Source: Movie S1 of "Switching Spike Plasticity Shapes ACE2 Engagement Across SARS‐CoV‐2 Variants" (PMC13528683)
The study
The authors use high-speed atomic force microscopy (HS-AFM) and single-molecule force spectroscopy to compare the ancestral spike and nine variants, in motion and in ACE2 binding. Spikes are purified, prefusion-stabilised trimeric ectodomains (HexaPro type, no furin site); no cells or virus are in the film.

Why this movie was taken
It is one of twelve raw recordings (Movies S1–S12), apparently one per spike preparation. By order this would be ancestral Wuhan-1, faster-eluting fraction (peak 1), but the caption names no variant and the file number does not match, so the variant is unsure. Spikes lie on mica in buffer at room temperature; those analysed have the stalk up and the three receptor-binding domains (RBDs) touching the mica. The brown-to-yellow image is AFM topography, not fluorescence. Coloured dots are presumably manual tracking marks: in each frame the authors marked the spike centre and the farthest point of each RBD. No colour key is given for the movie. Stated settings: about 160 ms per frame, 80 × 80 nm field. Scale bar 25 nm; no clock.

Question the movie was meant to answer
How do the RBDs of a single spike move relative to its centre over time?

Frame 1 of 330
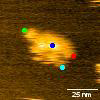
The molecule at the centre of the field is a single SARS-CoV-2 spike ectodomain, a trimer whose three protomers each carry a receptor-binding domain (RBD) on a flexible hinge. On virions, an RBD hinges between a "down" position, which hides most of its ACE2-binding surface, and an "up" position, which exposes it; ACE2 binding favours the open state and helps prepare spike for fusion. Here the HexaPro prolines and missing furin site hold the trimer prefusion, so the film probes RBD mobility around a stable core, without receptor.

The trimer now lies splayed and asymmetric. If the marks are the centre and RBD tips, one RBD reaches about 25 nm from the centre along a tapering protrusion, while the other two reach about 19 nm and sit close together on the opposite side, roughly 40° apart rather than the 120° of a symmetric trimer. Since the prefusion head is only about 15 nm wide in cryo-EM structures, the RBDs are probably extended outward, although tip broadening inflates these lengths and mica adhesion may help spread them. The tallest region, near the centre, fits a stalk-up core. The streaked lower edge could reflect movement during the scan or unstable tip contact; one frame cannot separate these.

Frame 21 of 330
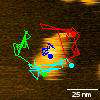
The spike is rearranging around its core, its RBDs swinging independently rather than the trimer simply turning as a rigid body. Within about 3 s at the stated frame rate, the two clustered RBDs separate, giving a more open three-lobed form. Two marked RBDs then occupy the same side for a while, before one long arm disappears from its old position and mass appears below the core. In the last few frames all three RBDs move, but not together: by the tracks, one swings about 45° over the core and then back, another jumps about 75° and the third about 65°, each within a single frame. The RBD tips now lie about 15, 18 and 26 nm from the centre.

Thermal motion about the hinges, with mica contacts breaking and re-forming, could produce such pauses and jumps; ATP is not needed. The marked centre also drifts about 8 nm, so the molecule probably slides or tilts too. Because the RBDs look alike and some jumps are large, swapped track identities could exaggerate these swings. A lobe appearing where the lower edge was streaked favours real mobility there, though tip dragging remains possible.

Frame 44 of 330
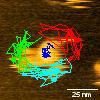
The spike keeps its core nearly in place while its RBDs alternately reach out and draw in, as expected for tethered domains moving thermally. The two large swings at the end of the last interval reverse within about 0.6 s, so they were excursions (or swapped labels), not a lasting rearrangement. Over the next few seconds the trimer extends a thin arm and a separate lobe, gathers into a compact, rounded form, then opens again, with marked RBD tips now about 21-29 nm from the centre. Reversible weak contacts with mica, and perhaps between domains, could produce this cycle.

Each RBD track now largely fills its own sector, while the centre marks stay within a few nanometres. This weakens my suggestion of ongoing sliding. The thin arm, briefly reaching roughly 33 nm, seems too long for RBD hinging alone; wider S1 displacement or tip dragging may contribute. Neighbouring tracks touch, so identity swaps remain possible.

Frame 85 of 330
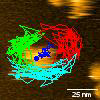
The spike keeps cycling between gathered and splayed forms, with no sign that it settles into either. Early in these roughly 6.5 s it draws into a compact, rounded mass, then becomes ragged. It rounds up again, then sends one RBD out along a thin arm to about 28-30 nm from the centre. That RBD does not stay out: within little more than a second its mark goes out and comes back to about 16-22 nm three times, sometimes from one frame to the next. Such quick reversal argues against lasting unfolding or loss of a subunit, and fits a tethered domain briefly held by mica or pulled by the tip.

A second RBD now sits about 20 nm out, near the far end of its arc. Its track spans nearly half a turn and enters both neighbours' sectors, so my "own sector" reading was too tidy, although label swaps could contribute.

The core also shifts about 8 nm, mostly at the end. Neighbouring molecules shift in broadly the same direction, so scanner drift may explain much of this. RBD motion therefore needs to be read relative to the centre.

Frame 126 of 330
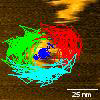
The spike goes through another gathered-to-open cycle, and its RBDs now mostly revisit ground they have already covered. Early in these roughly 6.5 s, the RBD that sent out the thin arm in the last interval stretches again to about 30 nm from the centre, and soon afterwards twice more to about 23-27 nm, with a real lobe beneath its mark each time. Between these stretches its mark crosses briefly to the other side of the core, either a large swing or a swapped identity. Meanwhile a cleft opens beside the core and a lobe reaches about 24 nm into the gap between two RBD sectors. The trimer then closes into a rounded mass and later pushes a lobe into that gap again. One RBD's track fills much of the gap, while the third stays within its existing arc. By the end the trimer is ragged again, with a low cleft on one flank. One dim frame on the way is height rescaling around a tall streak on bare mica, not a change in the protein.

Apart from the early excursions, the outer limit of the tracks barely grows. This fits bounded motion of tethered domains, probably limited by their linkers and by weak mica contacts, rather than progressive unfolding.

The centre moves back about 6 nm, so its earlier shift was temporary. Drift is uncertain: one neighbour leaves the field in roughly the same direction, but the other ends farther in, closer to this spike.

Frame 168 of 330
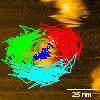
The spike goes through more gather-and-open cycles around a nearly stationary core, and its RBDs mostly retrace known ground. A cleft opens beside the core and closes again. Later the trimer's mass shifts toward one flank, leaving low areas on the opposite side, before it rounds up by the end. On that favoured flank, one RBD shows itself for a single frame as a real lobe on new ground, about 26 nm from the marked centre. Roughly 1.5 s later a lobe appears farther round the flank, with a small, apparently separate patch about 27 nm from the core. The patch then vanishes, so a domain briefly held by mica or moved mid-scan is likelier than lasting subunit loss, though a passing fragment is possible.

Near the end a second RBD also stretches for one frame to about 30 nm, with streaked relief beneath and beyond its mark. It does not exceed its old limit, and the third RBD keeps its own, further supporting tethered, bounded motion.

Neighbouring molecules move independently, one by about 15 nm and back, while this core stays within a few nanometres. They are therefore poor drift markers, which weakens my earlier drift argument. One ends close to an RBD's range, without visible contact.

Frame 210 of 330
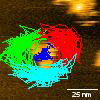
The spike shifts its mass from one flank to the other and back toward the middle, and this time its core moves too. First, the RBD on the flank favoured earlier stretches out again, to about 24 nm. A different RBD then takes over: for about half a second mass appears under the far end of its track, out to the edge of the field at least 28 nm from the marked centre, while the opposite side of the core looks low. About a second later that outlying mass is gone, and within a single frame the marked centre jumps about 12 nm to the opposite flank. The bulk of the relief now lies there too, and the centre is still marked near that spot more than a second later, before the trimer ends ragged. The whole molecule has probably slid or rocked over, unless the authors marked a different high point.

Such a reach seems too long for RBD hinging alone: an earlier HS-AFM study of spike on mica found RBDs mostly 10-20 nm from the axis (PMC9789309). The wider S1 region may be swinging out, or the tip may be dragging a domain, but a neighbour entering the field could also be mistaken for an RBD. Two RBDs have now made long excursions, so my claim of a firm outer limit holds better for the third, which mostly fills in its existing range.

The neighbouring molecule briefly reaches the edge of one RBD's range, then retreats; no lasting association forms.

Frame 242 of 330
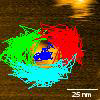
The spike keeps opening and regathering around its core, and this time a different RBD moves the most. Over about 5 s, low areas open along one side of the core, its mass leans toward the opposite flank, and it is rounder again by the end, with a cleft remaining on one edge. On the flank it leans toward, one RBD's track gains a few nanometres in two places. It first reaches about 28 nm toward the neighbouring molecule, then sideways to roughly 30-34 nm, where a real lobe stands beside its mark for a single frame and is gone in the next. The other two RBDs add almost nothing, so activity differs between protomers over seconds, as thermal motion with intermittent mica contacts would produce.

I had given this RBD a firm outer limit; that now looks too strong. However, its first new reach comes while the neighbour sends a lobe close to the same spot, so the two could have touched or been confused. The neighbour withdraws and later returns partway, so no stable association is visible. Just as that first reach appears, the marked centre jumps about 13 nm toward the active flank, so part of the new reach is probably whole-molecule sliding or tilting.

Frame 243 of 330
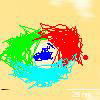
The spike does not visibly change over this single step of about 0.16 s. It remains a raised core surrounded by its three RBD ranges, and the neighbouring molecule stays where it was. The sudden paling of the whole field is not the protein growing taller: a short, very low streak has appeared on bare mica, probably a brief loss of tip control, and automatic height scaling has apparently compressed everything else.

That compression hides the cleft seen a moment ago, so this frame cannot show whether the trimer has opened or closed. The RBD that was reaching sideways is still marked about 33 nm from the core, close to its recent limit, so it may still be extended. Without readable relief beneath that mark, however, this adds little evidence of a real domain so far out. The tracks around the other two RBDs and the core show no clear new movement.

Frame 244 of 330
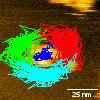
The spike has kept its raised core in place and is still splayed, with one domain held out on the flank that was active before. Normal height contrast is back and the very low streak is gone, supporting a momentary loss of tip control rather than any change in the protein. A separate lobe is now readable about 25 nm from the core, its outer edge near 30 nm, where two RBD ranges meet. No relief stood there two frames ago, so the domain arrived within about 0.3 s, at nearly the spot where a lobe flashed up for one frame in the previous cycle. That makes a truly extended domain likelier than I could say one frame ago.

An RBD, perhaps with more of S1, probably rests there on a weak mica contact. The mark at the lobe's outer edge belongs to the RBD that was reaching sideways, now about 15-20° farther round the core, so that RBD has probably swung along the flank rather than drawn in. Low ground borders the core on the side toward the neighbouring molecule, which stays apart, so the trimer has not regathered there.

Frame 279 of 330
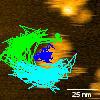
The spike releases one extended domain, sends out another, then shifts its mass toward the flank facing the neighbouring molecules. The held-out lobe lasts about a second in all and disappears, returning only for single frames nearby within the next second. This fits a weak mica contact that breaks and briefly re-forms. A different RBD then stretches twice, the second time to about 28 nm from the core, with real relief beside its mark, and withdraws within about half a second.

By the end, a broad lobe joined to the core reaches about 23 nm, while the opposite side is low. One RBD's track vanishes here, exposing this relief; the authors probably stopped following it, so this is not evidence that the domain was lost. Another RBD's mark now lies in that sector, meaning either a large swing or a swapped identity. A separate, streaked patch about 30 nm out could be the unmarked domain or material from a neighbour.

One neighbour reaches the edge of the spike's range repeatedly over about 2.5 s, where touching cannot be excluded, then draws back. No lasting association follows.

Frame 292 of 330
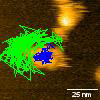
The spike draws its broad lobe in and ends as a compact, rounded trimer, while a neighbouring molecule closes in until the two nearly touch or do touch. The lobe first stretches, for one frame, into a streaked arm reaching about 30 nm, then collapses within about half a second. It partly re-forms before the flank goes low again, and by the end mass surrounds the core. The separate patch near 30 nm goes almost at once, as the arm appears nearby, so they may be one domain moving between brief mica contacts.

The neighbour's tallest part moves about 9 nm nearer, to roughly 32 nm from the spike's centre, and it now sends a streaked bridge to the edge of the marked RBD's range. Two flexible domains could be brushing together, but tip broadening or dragging could also join them, and one frame does not show binding.

A second RBD's track disappears, exposing mostly bare mica: tracking ended, but no domain is extended there now. The remaining track was partly hidden beneath it and reaches well into that sector, so I earlier underestimated how far the RBD ranges overlap, unless identities were swapped.

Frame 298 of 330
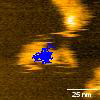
The spike opens again within about a second, spreading from a compact trimer into two broad lobes on opposite sides of its core. The flank away from the marked RBD changes first. It becomes ragged, sends out a thin arm to about 27 nm from the centre, then thickens into a lobe. By the end, the lobes reach roughly 22 and 27 nm, with low ground beside the core on the side facing the upper neighbour. One or more RBDs, perhaps with more of S1, have probably swung out to new weak mica contacts.

The neighbour's bridge breaks almost at once; its later approaches also end in streaks and a gap, and its tallest part finishes about 4 nm farther away. At most, the molecules brush each other. The last RBD track ends here, which is a tracking change, not domain loss. Its final large swing ended beside the neighbour's lobe, so that mark may have followed the wrong molecule.

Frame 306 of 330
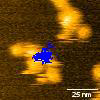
The spike moves its mass off the flank nearest the upper neighbour and, within about 1.3 s, sends out domains on the other side of its core. The lobe on the abandoned flank first rounds up, then thins to a streak and is gone. Meanwhile a rounded lobe appears about 18 nm out on another flank and breaks into streaks one or two frames later. Next a ragged arm extends away from the neighbour and resolves into a round knob, also about 18 nm from the centre, held by a faint neck. By the end, three uneven lobes reach roughly 23-29 nm.

A compact knob on a thin connection is what a folded RBD, or a larger part of S1, would look like when swung out on its linker. No tracks now identify the domains, and all three lobes lie on one side of the old centre marks, so the molecule may also have slid or tilted. The neighbour extends a similar knob while staying separate, so such excursions do not require contact between them.

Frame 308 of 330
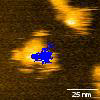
The spike draws in its lower domains and regathers on the side away from its old core position, within about 0.3 s. The knob on the far flank first broadens into a ragged mass that spreads toward the upper side, while the lower lobe thins but still reaches over 20 nm. One frame later that lobe has collapsed into streaks, so its mica contact probably broke. The trimer is now a rounded mass with a short, streaked arm. A separate patch above it, about 20 nm from the tallest part, is cut off abruptly, as expected if a tethered domain moved between scan lines; a detached fragment is less likely.

The tallest relief lies at the far end of the centre marks, which extend about 1 nm farther that way. This supports a slid or tilted core, so I was wrong to call all of them old: centre tracking apparently continues. The neighbour loses its own knob just as quickly and stays separate, so rapid retraction needs no contact between molecules.

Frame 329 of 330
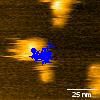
The spike keeps throwing out and recovering single domains to the end, without settling into a closed or permanently splayed form. Within these roughly 3.4 s, a lobe next to the core moves outward and becomes a compact knob about 30 nm away, joined only by a thin streaked neck. Half a second later it is gone and the trimer is rounder. By the end, a similar knob stands about 27 nm out on a different bearing, again with a streaked neck.

A folded RBD, probably with more of S1, swinging out to brief mica contacts would explain this. Repeated recovery argues against subunit loss, although the knobs may not be the same domain. The opposite flank stays ragged, so domains there are probably moving during the scan.

Centre marks extend about 4 nm toward the tallest relief, supporting further sliding or tilting. The neighbour approaches, perhaps brushing the spike through streaked bridges, but ends clearly apart with its own knob, so again no stable association forms.

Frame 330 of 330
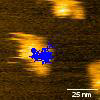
The spike is reeling its extended domain back in as the film ends. Within a single frame, about 0.16 s, the knob draws in from about 27 to 20 nm from the tallest relief and its streaked neck gives way to a broader connection with the core. This supports a tethered domain, probably an RBD with more of S1, releasing a brief mica contact rather than a detached fragment. The opposite flank changes too: its ragged edge shortens while a streaked projection appears higher up, so other domains are probably moving during the scan.

The centre marks barely change, giving no clear evidence of further sliding. The neighbour loses its own knob and shows a lobe on another side while staying clearly separate, so both molecules rearrange without contact.

The film thus ends mid-excursion, with repeated recovery around a core that also shifts. Mica contact and tip forces may shape these motions, so they need not match RBD motion on a virion.

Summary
A prefusion-stabilised spike trimer carries three RBDs on flexible hinges, so thermal motion can move them without ATP or receptor. Mica contacts probably hold domains briefly, then release them. The trimer starts splayed, with marked RBD tips about 19-25 nm from its centre. By about 3 s the RBDs have rearranged independently, and by about 7 s the molecule has gathered and reopened. It repeats this cycle irregularly to about 39 s, with excursions usually reversing within about a second. Early RBD tracks look like separate sectors, but they later overlap, and some reach 30 nm or more. The marked centre jumps about 12 nm between flanks within single frames near 31 s and 35 s, so the whole molecule probably slides or rocks at times. Single frames darken at about 16.5 s and pale at about 39 s, both scaling or tip effects. RBD tracking ends in stages from about 44.5 to 47.5 s, but the trimer keeps changing. It becomes compact at about 46.5 s, opens into two lobes a second later, then extends knobs on thin necks. The film ends at about 53 s with a knob being drawn in. A neighbour approaches repeatedly without lasting association.

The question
Partly answered. The RBDs move as tethered domains, swinging around the core and reaching out, then drawing back over fractions of a second to seconds, without settling into one arrangement. In the first 48 frames, where marks are easiest to follow, an RBD typically turns about 18-20° per frame. That is close to the 19-24° per 154 ms in an earlier HS-AFM study of spike on mica, which read the RBDs as fully open (PMC9789309). Frames 1-44 show independent swings and a gather-and-open cycle; frames 85-126 show ground being revisited; frames 168-244 show unequal activity and longer reaches. Frames 298-330 show excursions in relief alone, without RBD identities. In those first 48 frames most tips lie about 15-29 nm from the centre (median about 21 nm); later, accumulated tracks show where RBDs went better than when. The centre itself moves, sometimes abruptly, identities may swap, and mica and tip forces act. The film cannot separate RBD hinging from wider S1 motion, nor assign RBDs as "up" or "down".

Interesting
1. Knobs on thin necks reach about 27-30 nm (frames 306-330), beyond the 10-20 nm reported earlier for RBDs on mica (PMC9789309) and apparently too far for RBD hinging alone. The NTD or more of S1 may swing out too, transiently loosening the trimer. Confidence is moderate for real excursions and low for domain identity. Domain-specific Fabs, or a disulfide locking the RBDs down, could test this.

2. The RBD ranges reach about 33-36 nm along the streak (fast-scan) axis but only about 25 nm across it (frame 243). The tip may drag domains along that axis, or the molecule may simply be asymmetric. In the opening frames of four sister recordings the bias is mixed: Movie S3 shows it, S7 shows it weakly, S2 and S10 do not. The earlier study also saw no noticeable dragging under its own conditions (PMC9789309). This favours orientation or asymmetry of this molecule, without excluding drag. Confidence is moderate for the difference and low for its cause. Rotating the scan direction and varying tip force across many molecules would help.

3. Different RBDs are most active at different times: one around frames 151-187, a second around 188-193, the third around 222-253, then the first again near 256-262. Protomers may take turns, or their mica contacts may break independently. Confidence is low with one molecule. Centre-corrected cross-correlations from many trimers, with one RBD labelled, could test coupling.

